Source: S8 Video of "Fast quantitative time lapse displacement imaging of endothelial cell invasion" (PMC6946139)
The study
The authors combine light-sheet microscopy (SPIM) with image registration to follow endothelial sprouts and the deformation of the matrix around them. Human umbilical vein endothelial cells (HUVEC) are seeded on a 1.5 mg/ml collagen I gel containing the pro-angiogenic factor S1P and fluorescent beads, and invade it overnight before live imaging at 37°C.

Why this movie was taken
It compares two time resolutions for the same protrusion of a sprout. The grey signal is taken to be LifeAct-GFP2, which labels F-actin in the cells; the beads do not appear to be shown. Two panels show the same crop (61 x 73 x 18 µm, drift-compensated), one at a 1 min interval and one at a 4 s interval. The caption says left is 1 min and right is 4 s, but the right panel is black in the last frame while the left is not, so the sides may be swapped and black frames may be a display effect. The printed clock runs from 00:00 to 19:56 (min:s); about 300 frames, consistent with 4 s per frame. Scale bar 10 µm. No drug treatment is stated for this recording.

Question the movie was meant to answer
What protrusion shape dynamics can be seen at each of the two imaging intervals?

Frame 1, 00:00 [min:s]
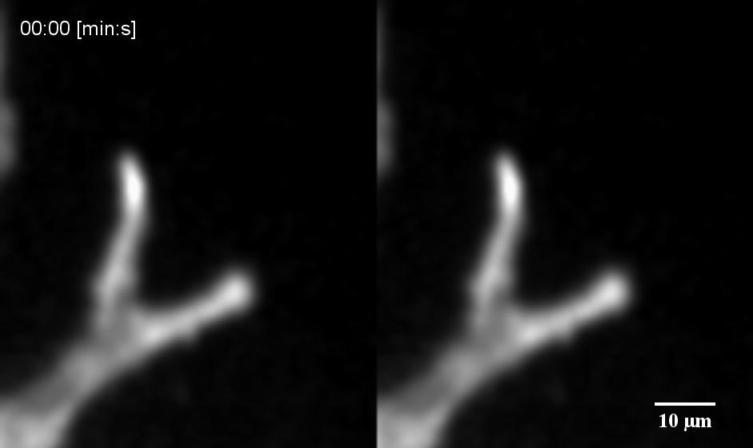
An endothelial cell at the front of a sprout is probing the collagen around it with a forked protrusion. HUVECs that have invaded the gel overnight, drawn in by S1P, send out such extensions ahead of the cell body. In general, Arp2/3- and formin-driven actin polymerization pushes the tip out, integrins grip collagen fibres, and myosin II pulls back on them. Whether a branch grows, stalls or retracts depends on the balance between polymerization, adhesion and contraction, and on whether the matrix gives way. These processes act over seconds to minutes, so the recording asks which shape changes a 4 s interval captures that a 1 min interval would miss.

At time zero, both panels show the same state. A thick stalk, continuous with the cell, splits into two branches roughly 20 to 27 µm long. LifeAct, taken to report F-actin, is most intense near the end of the longer, slightly bent branch and is also raised at the blunt tip of the shorter one and at its base. Actin concentrated there fits active assembly, but bundling, contraction or simple thickness could give the same signal. A small spur on the shorter branch may be a nascent side protrusion. One frame cannot tell whether either branch is advancing or retracting.

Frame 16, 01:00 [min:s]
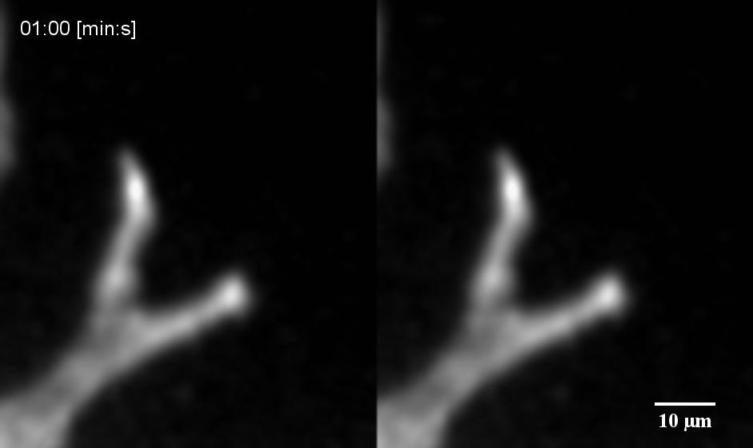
The cell reshapes the actin inside both branches within a minute while barely changing their reach. In the shorter branch, F-actin builds up at the blunt tip by about 20 s, spreads back along its lower side by 40 s, then shrinks to a small knob on a thinner shaft by 60 s. The tip ends at most about half a micrometre further back. Probably a burst of assembly was followed by disassembly or contraction, though LifeAct cannot separate these. The spur seen at time zero is gone by about 20 s and the actin at the branch base has faded, so if it was a side protrusion, it did not take hold.

The longer branch bends more sharply below its actin-rich end while its tip narrows to a point, perhaps because it is being pulled or compressed against fibres, which are not visible here.

The left panel stays unchanged until 01:00, confirming it as the 1 min series; it misses the actin pulse entirely.

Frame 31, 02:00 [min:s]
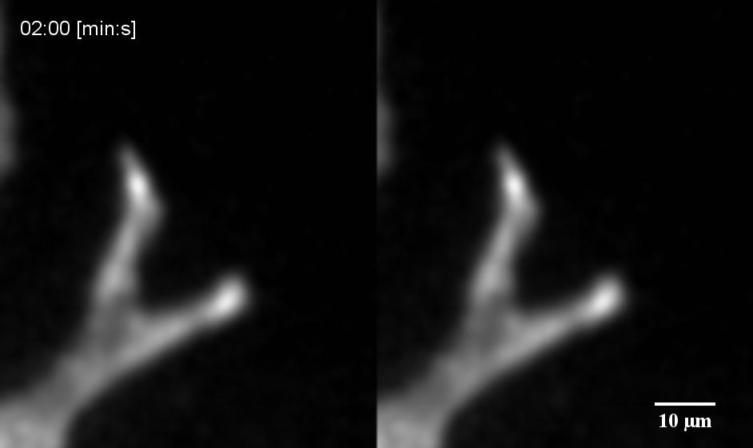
The cell redistributes F-actin within both branches again, still without changing their reach by more than about a micrometre. In the shorter branch, LifeAct stays in a compact knob until about 01:20, then extends back along the shaft into an elongated club by 01:28 to 01:40, which persists to 02:00. The peak shifts rearward by roughly 1 to 1.5 µm while the tip holds its place. Retrograde actin flow balanced by tip assembly could do this, as could new assembly or bundling behind the tip. This resembles the backward spread in the first minute, hinting at repeated remodelling rather than a single burst.

In the longer branch, the elbow bulges outward by about a micrometre as its actin-rich zone shortens toward the tip, probably a local side protrusion or further bending. LifeAct also fades at the fork, leaving its lower edge more distinct, perhaps through cortical reorganization or thinning there.

The 1 min series captures the net change but not its timing.

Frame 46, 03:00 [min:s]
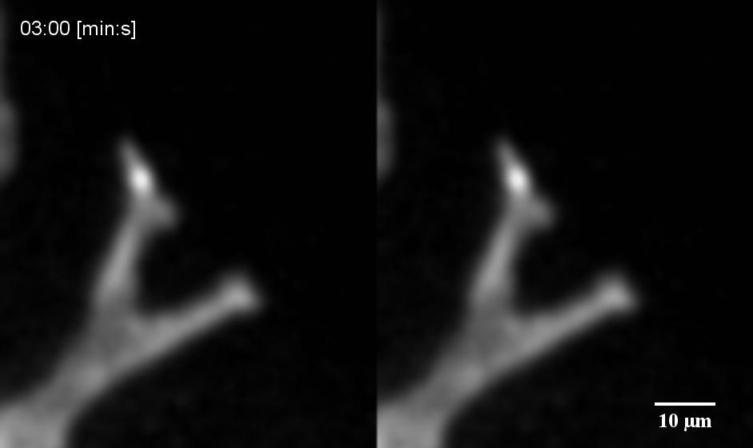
The cell now extends its outline at two sites, and neither coincides with its strongest F-actin. At the elbow of the longer branch, the bulge sharpens from about 02:20, stands out as a blunt side protrusion by 02:40 and reaches roughly 2 µm further out by 03:00. This favours side branching over the simple bending considered earlier. LifeAct stays weak in this bud but condenses into a compact focus just tipward of it, perhaps bundled or contracting actin, while the bud may contain a thinner, newly assembled network.

In the shorter branch, the club of F-actin fades mainly between 02:08 and 02:32, ending close to shaft intensity. The tip then flares and its outer corner advances by 1 to 2 µm. Disassembly or spreading of the dense actin, perhaps with relaxed contraction, could have allowed this, but the sequence does not prove cause.

The 1 min series shows both outcomes in a single jump at 03:00, losing the order of actin loss and flaring.

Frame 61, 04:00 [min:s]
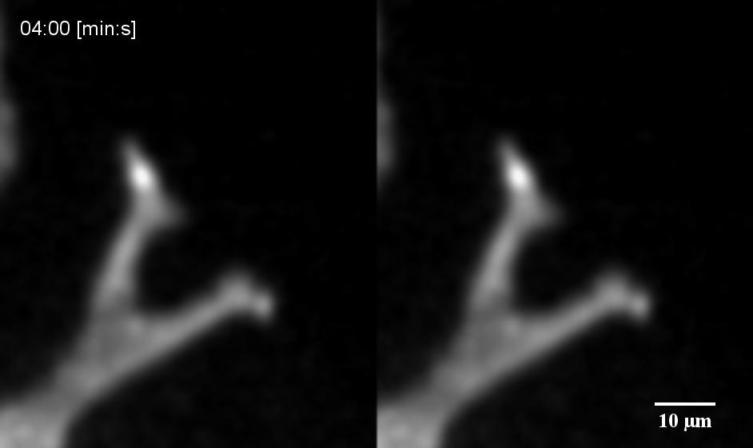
The shorter branch sends out a new, turned tip from the outer corner of its flared end, and the cell fills it with F-actin only after most of the extension is done. The corner advances about 1.5 to 2 µm by 03:28, then nearly stops. LifeAct then condenses at its end into a knob set off by a slight neck, strongest around 03:52. Thin, newly polymerized actin probably pushed first, then became denser by continued assembly, bundling or contraction once the tip met resistance or adhered. The blunt shoulder beside it stays behind, so the advance is steered to one corner, perhaps along a fibre that is not visible here.

On the longer branch, the side bud persists but tapers from blunt to pointed, with at most about 1 µm of added reach. It remains poor in F-actin, while the dense focus tipward of it holds its place.

The 1 min series shows the finished knob at 04:00, but not that extension preceded actin enrichment.

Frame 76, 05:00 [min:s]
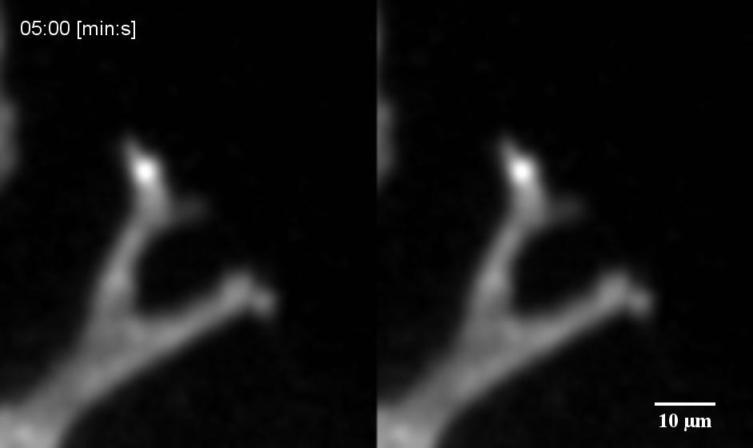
The cell turns the side bud on the longer branch into a slender, filopodium-like process. The bud keeps its reach until about 04:20, then lengthens by roughly 2 to 3 µm by 04:32 and nearly stops. Its broad base thins, and by 04:40 to 04:48 it ends in a small swelling beyond a narrow neck, which has evened out by 05:00. Formin-type elongation of a few parallel filaments would fit such a quick, narrow extension, while loss of branched actin could slim the base. Low LifeAct signal is expected in so thin a process. The main actin focus stays nearby, shifting slightly tipward and becoming rounder, so it does not move into the new process.

On the shorter branch, the knob holds its place but loses F-actin relative to the shoulder behind it, and its neck becomes clearer. The enrichment at 04:00 was therefore short-lived and has brought no further advance.

The 1 min series jumps from bud to thin process, missing the fast step and the transient swelling.

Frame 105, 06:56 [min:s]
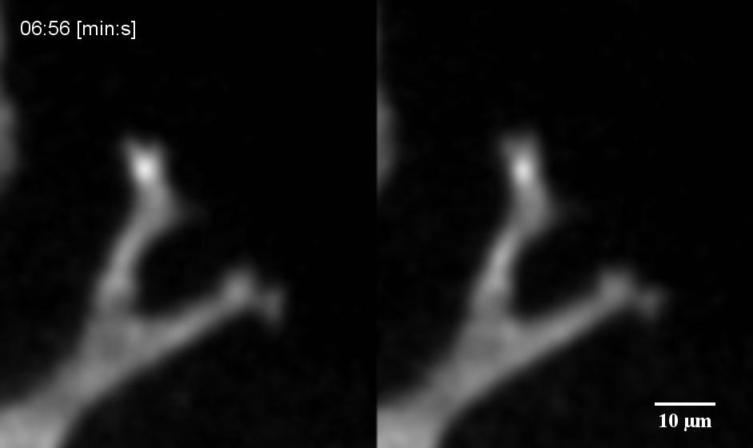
The cell largely withdraws its exploratory side process and splits the tip of the longer branch instead. The filopodium-like process fades within about 40 s, mostly before 05:40, leaving a short, pointed stub at the elbow and only a trace of LifeAct beyond it. Its filaments probably depolymerized or were drawn back after failing to gain a lasting hold, although the trace means part of it may only have thinned. Meanwhile the single tip broadens by 05:40 and forms two short prongs by 06:00, which become less distinct by 06:56. New polymerization beside the old point probably made the second prong. The F-actin focus stays at their base but narrows and dims, while LifeAct rises modestly along the shaft below the elbow by 06:56. Whether actin moves between these sites cannot be told.

On the shorter branch, the knob spreads sideways and reaches about 2 µm further out, then becomes fainter and irregular beyond its thin neck. Its advance has therefore resumed without renewed F-actin enrichment.

The 1 min series still shows 06:00, catching the fork but missing its build-up and later blunting.

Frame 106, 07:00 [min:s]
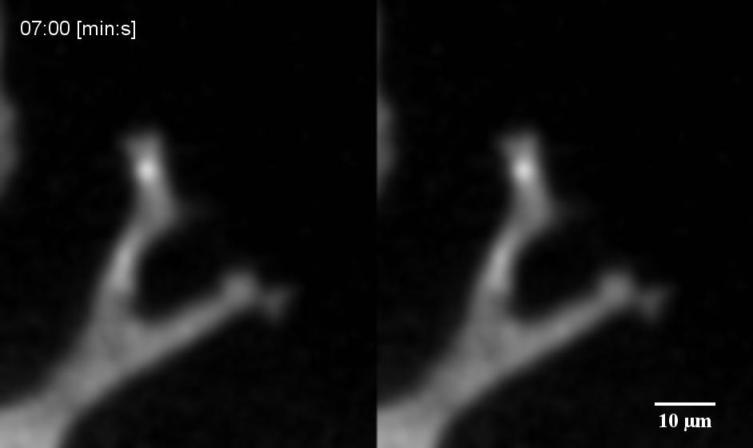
The cell holds its shape over these 4 s. In the 4 s series both branches keep their reach, the F-actin focus near the longer tip stays in place, and the ragged end of the shorter branch differs by no more than frame-to-frame flicker. Remodelling here therefore builds up over tens of seconds, slower than this sampling step.

The large jump is the 1 min series refreshing from 06:00 to 07:00. Over that minute the longer branch's two prongs merge into a blunt, flared end, probably as the gap between them fills or the prongs partly retract. Its F-actin focus narrows and dims, while LifeAct gathers into an elongated streak along the shaft below the elbow, perhaps bundled or contracting actin. On the shorter branch, the upright knob becomes a fainter, two-cornered end reaching about 1 µm further, consistent with thin, exploratory protrusion. The coarse series gives this outcome without its sequence.

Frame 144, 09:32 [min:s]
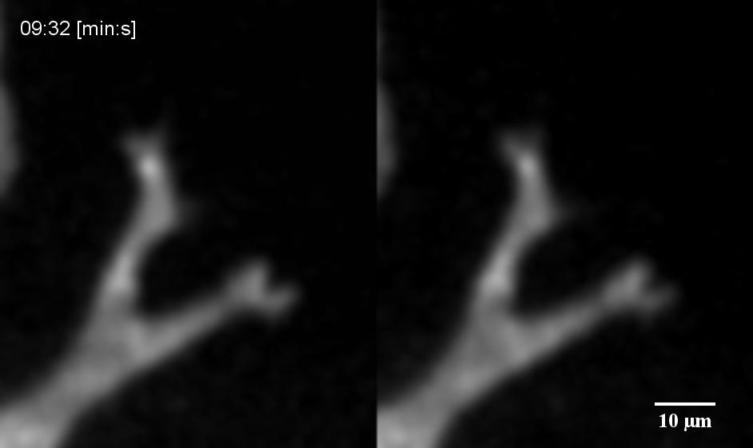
The cell revives the stalled shoulder of the shorter branch and turns it into a second leading prong. The shoulder first broadens and its neck to the outer tip fills in by about 07:52. The outer tip condenses into a compact knob around 08:16 to 08:40, and the shoulder then pushes out to a point by 09:08, ending roughly 3 µm further out. As it does, LifeAct becomes stronger in the new prong while the outer tip grows fainter and gains only 1 to 1.5 µm. The steering to one corner seen at 04:00 was thus reversible. Polymerization probably restarted at the shoulder, perhaps competing with the outer tip for actin or membrane.

On the longer branch, one side of the blunt tip shoots out by about 1.5 µm, peaking at 08:00 to 08:08, and is gone by 08:16, a probe lasting well under a minute. The F-actin focus then dims while the shaft stays bright, so bleaching alone is unlikely. The end frays into two faint prongs, and the bend below the elbow eases, perhaps through lost bundling or relaxed tension.

The 1 min series goes from a rounded shoulder at 08:00 to a fork at 09:00, missing the intervening outgrowth. It happens to sample the longer branch's brief spike and holds it for a minute as if it lasted.

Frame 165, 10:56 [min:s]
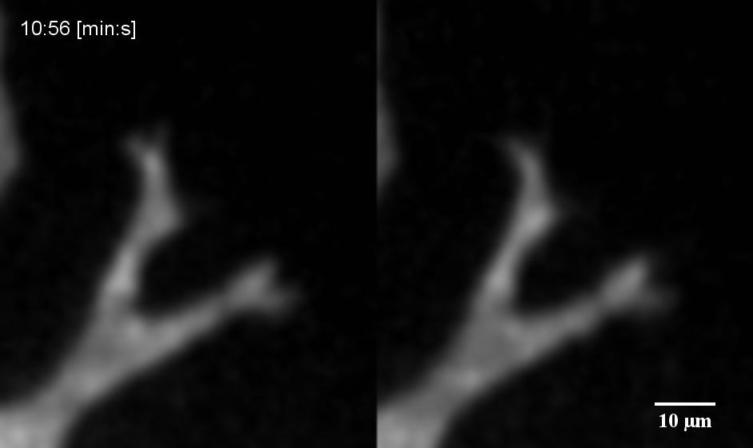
The cell holds the reach of both branches nearly constant while shifting F-actin away from some of their ends. On the longer branch, the focus near the tip, once the strongest signal there, fades into the shaft by about 10:16. The frayed end then slims to a single faint, curved point by 10:56. LifeAct instead rises at the elbow, mostly after 10:40, while the streak lower in the shaft persists. Probably the tip network is disassembling as actin bundles or assembles at the elbow, perhaps where the branch is under tension; the movie cannot show whether the same actin moved.

On the shorter branch, the cell maintains the newer prong and lets the older outer tip weaken. The newer prong is clearly the denser by 10:56, with little added reach, and the shaft just behind the fork narrows. This supports competition between prongs, though the outer tip has faded rather than fully retracted.

The 1 min series still shows 10:00, with the longer branch's tip forked and no actin rise at its elbow.

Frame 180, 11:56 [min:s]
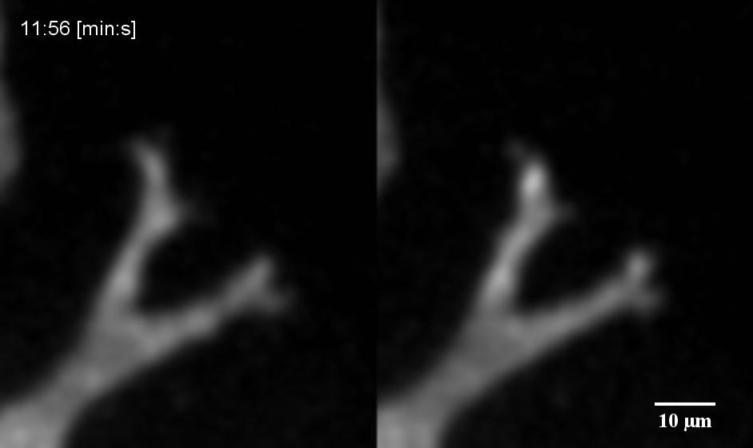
The cell rebuilds an F-actin focus near the end of the longer branch, so the dispersal seen by 10:56 was reversible. LifeAct at the elbow falls by 11:16 as a modest enrichment appears between elbow and tip. This enrichment weakens, then becomes the strongest signal in the branch between 11:44 and 11:56. Such a rapid return favours pulsed assembly or contraction over steady growth. The branch gains no reach: its end draws back by about 1 µm and thins to a faint wisp beyond the focus, so actin is probably condensing behind a thinning tip. LifeAct in the lower shaft also peaks around 11:36 to 11:44, but actin transport between these sites cannot be shown. At the elbow, where a very faint extension has persisted, a short spur is clearer by 11:56, perhaps renewed side probing.

On the shorter branch, the newer prong pushes out by a further 1.5 to 2 µm, rounding into a necked knob by 11:28, then stalls and dims somewhat. The outer tip pulls back by about 2 µm over the same minute. The favoured prong therefore grows while its rival shrinks, as expected if they compete for actin or membrane, though no transfer is visible.

The 1 min series still shows 11:00, before the new focus.

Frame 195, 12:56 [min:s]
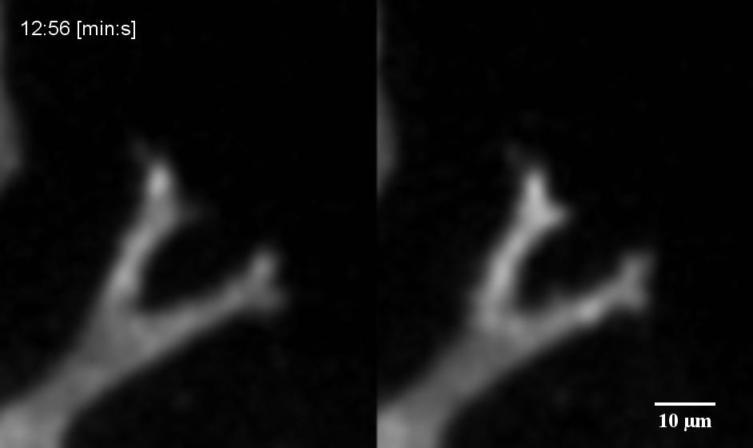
The cell shifts F-actin away from both branch ends toward their shafts. In the shorter branch, LifeAct leaves the newer prong's knob after 12:16, appears at the base of the two prongs at 12:24, then lies progressively further back, about 6 µm down the shaft by 12:56. That is near 11 µm/min, faster than the 0.05 to 7 µm/min measured for retrograde flow in several cell types spread on flat surfaces (PMC2535565), so a travelling zone of assembly or contraction is more likely than filaments simply flowing rearward. The newer prong loses its neck but roughly keeps its reach, while the outer tip withdraws about another 2 µm, perhaps by contraction or loss of its network.

In the longer branch, the rebuilt focus spreads toward the elbow by 12:16. The elbow spur then fills into a dense, pointed corner by 12:24 and persists without extending further, so it is being reinforced rather than lengthened. The dense part of the tip draws back by 1 to 2.5 µm, while its faint wisp stays where the tip was, so the cell is emptying its foremost end of F-actin. LifeAct also strengthens toward the branch base.

The 1 min series still shows 12:00, missing the rearward sequence.

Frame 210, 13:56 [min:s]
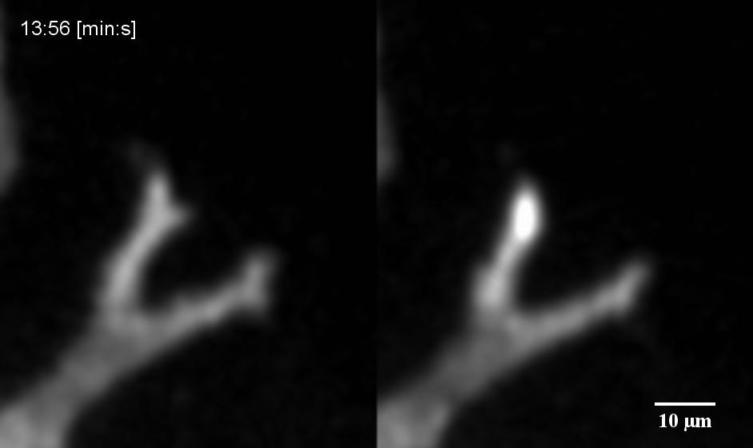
The cell concentrates F-actin at the end of the longer branch and then pulls that end in. LifeAct rises around the elbow by 13:16 and strengthens sharply by 13:28, giving this branch its strongest signal so far. The elbow corner then shortens and, by 13:56, has been absorbed into a compact oval focus. So the corner called reinforced at 12:56 was not stabilized. The tip retreats by about 2 µm, mostly after 13:44, pulling away from the faint wisp at its former end, which stays behind. Because the enrichment comes first, actomyosin contraction probably compacts the network and tensions the branch. Myosin is not visible, but in the companion recording of this sprout (S9 Video) beads near the fork begin moving toward the cell body before the tip's fast retreat, about 0.5 µm by 13:44.

On the shorter branch, the outer tip is resorbed by about 13:44, leaving the newer prong as a single tapered end. This completes the prong selection, without any advance. The rearward shift of F-actin continues in steps: a patch lies nearer the fork by 13:08 and another at the fork itself by 13:28 to 13:44, before the shaft evens out. Successive local assembly or contraction fits this better than one moving mass of filaments.

The 1 min series still shows 13:00, before the surge.

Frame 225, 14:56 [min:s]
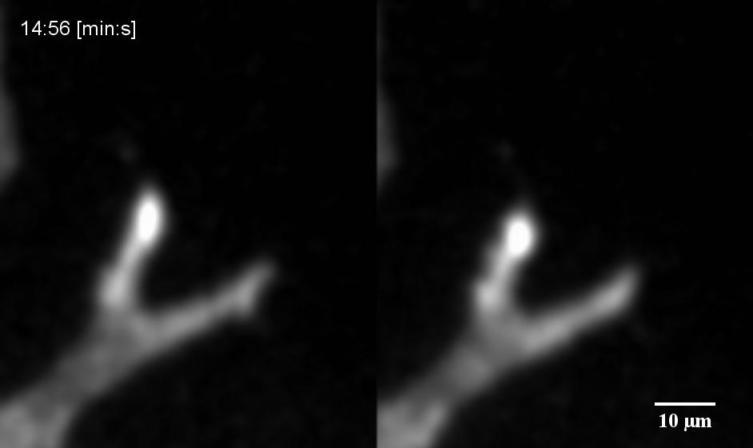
The cell keeps pulling in the longer branch while its F-actin stays packed behind the tip. The end retreats about another 4 µm, mostly before 14:20 and at its fastest near 9 µm/min, then slows, and the focus travels back with it, becoming shorter and rounder. A small, faint LifeAct-positive spot stays at the former tip, separated from the branch by 14:00, so the foremost end was probably left attached to the matrix. In the companion recording (S9 Video), beads near the fork move about 0.7 µm toward the cell body over this minute while those around the old tip hardly move. That supports contraction along a branch still gripping collagen near its base, with the tip letting go.

A small side bump appears beside the focus by 14:08, fills in by 14:24 and is gone by 14:36, so probing probably continues during retraction without gaining a hold. Near the branch base, LifeAct evens out, then returns in an outer bulge by 14:48 to 14:56, perhaps local assembly or slack membrane and cortex.

On the shorter branch, F-actin condenses into a knob at 14:24 to 14:36, then spreads back into a smooth rod as the tip withdraws by 1 to 2 µm. Both branches are now shortening, consistent with, but not proof of, shared contraction.

The 1 min series still shows 14:00, missing both the side bump and the knob.

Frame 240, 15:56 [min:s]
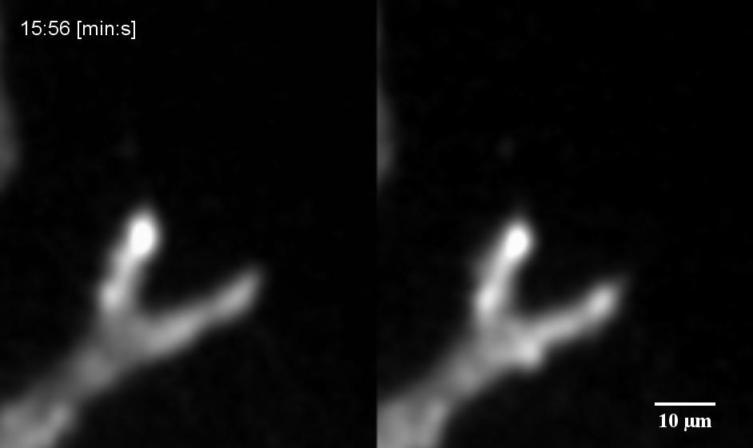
The cell shortens the longer branch more slowly and opens a new side protrusion at the fork end of the shorter one. The longer branch's tip retreats by just under 2 µm, about half the previous minute's distance. Its F-actin focus stretches back along the shaft by 15:16 to 15:28, then rounds up again as LifeAct returns to the outer bulge at its base. Contraction may now be weaker, or better resisted by adhesion; this movie cannot show force.

In the shorter branch, F-actin gathers into a streak along the shaft until about 15:28, then disperses. A faint bud appears about 6 µm nearer the fork by 15:36, fills with LifeAct and stands roughly 2 µm out by 15:56. Local assembly is the likeliest cause; whether the streak supplied its actin is unknown. Meanwhile the tip withdraws another 2 to 3 µm and condenses into a knob, so probing shifts toward the base as the tip retracts. In the companion recording (S9 Video), beads beside this tip are carried about 0.4 µm toward the cell body over the same minute, so the branch is probably pulling on collagen as it shortens.

The 1 min series still shows 15:00, before the bud.

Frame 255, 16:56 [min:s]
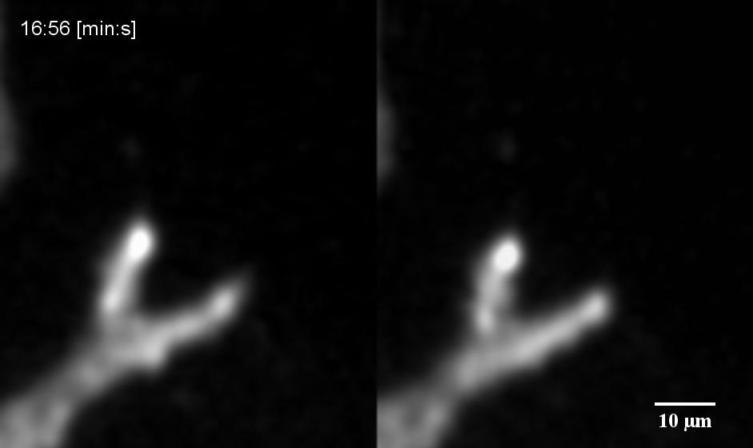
The cell takes back the side protrusion it had just opened near the fork and reorganizes that region into a straight, actin-rich shaft. The bud shrinks by 16:16 and is largely absorbed by 16:36, so the local assembly suggested at 15:56 did not take hold. Meanwhile LifeAct rises in the adjoining stalk and by 16:36 forms a nearly continuous streak from there along the shorter branch. Bundling or tension along the branch's axis could straighten it this way, though force is not visible. The faint extension beyond its knob also disappears, and the tip withdraws by 2 to 3 µm.

The longer branch goes on shortening, slightly faster: its F-actin focus moves back another 2 to 3 µm and rounds up. A small shoulder beside it at 16:08 to 16:16 merges into it by 16:24, repeating the brief, unsuccessful probing of 14:08. LifeAct at this branch's base fades, then returns as a spot by 16:48, suggesting recurrent local remodelling.

The 1 min series still shows 16:00, catching the bud but not its loss.

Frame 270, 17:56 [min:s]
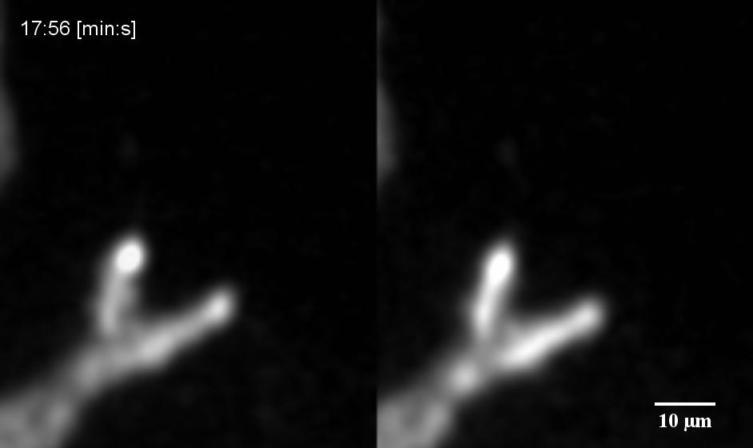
The cell breaks the F-actin streak that ran from the stalk into the shorter branch into two separate concentrations. LifeAct dips at the fork by 17:16, leaving a rounded patch in the stalk and a streak in the branch. The streak condenses into a strong mid-shaft focus by 17:28 while the tip knob dims. The continuous bundle suggested at 16:56 was therefore short-lived, and local contraction or assembly at two sites is more likely. Between 17:44 and 17:56 the mid-shaft enrichment spreads some 3 to 4 µm toward the fork, probably too fast for filament flow alone, while the stalk patch weakens. The tip withdraws only 1 to 2 µm.

The longer branch also shortens by 1 to 2 µm, more slowly than in the previous minute. Its focus elongates from a round spot into the shaft, which becomes narrower and denser by 17:56. This fits axial compaction or bundling, though tension cannot be measured here.

The 1 min series still shows 17:00, before the streak splits.

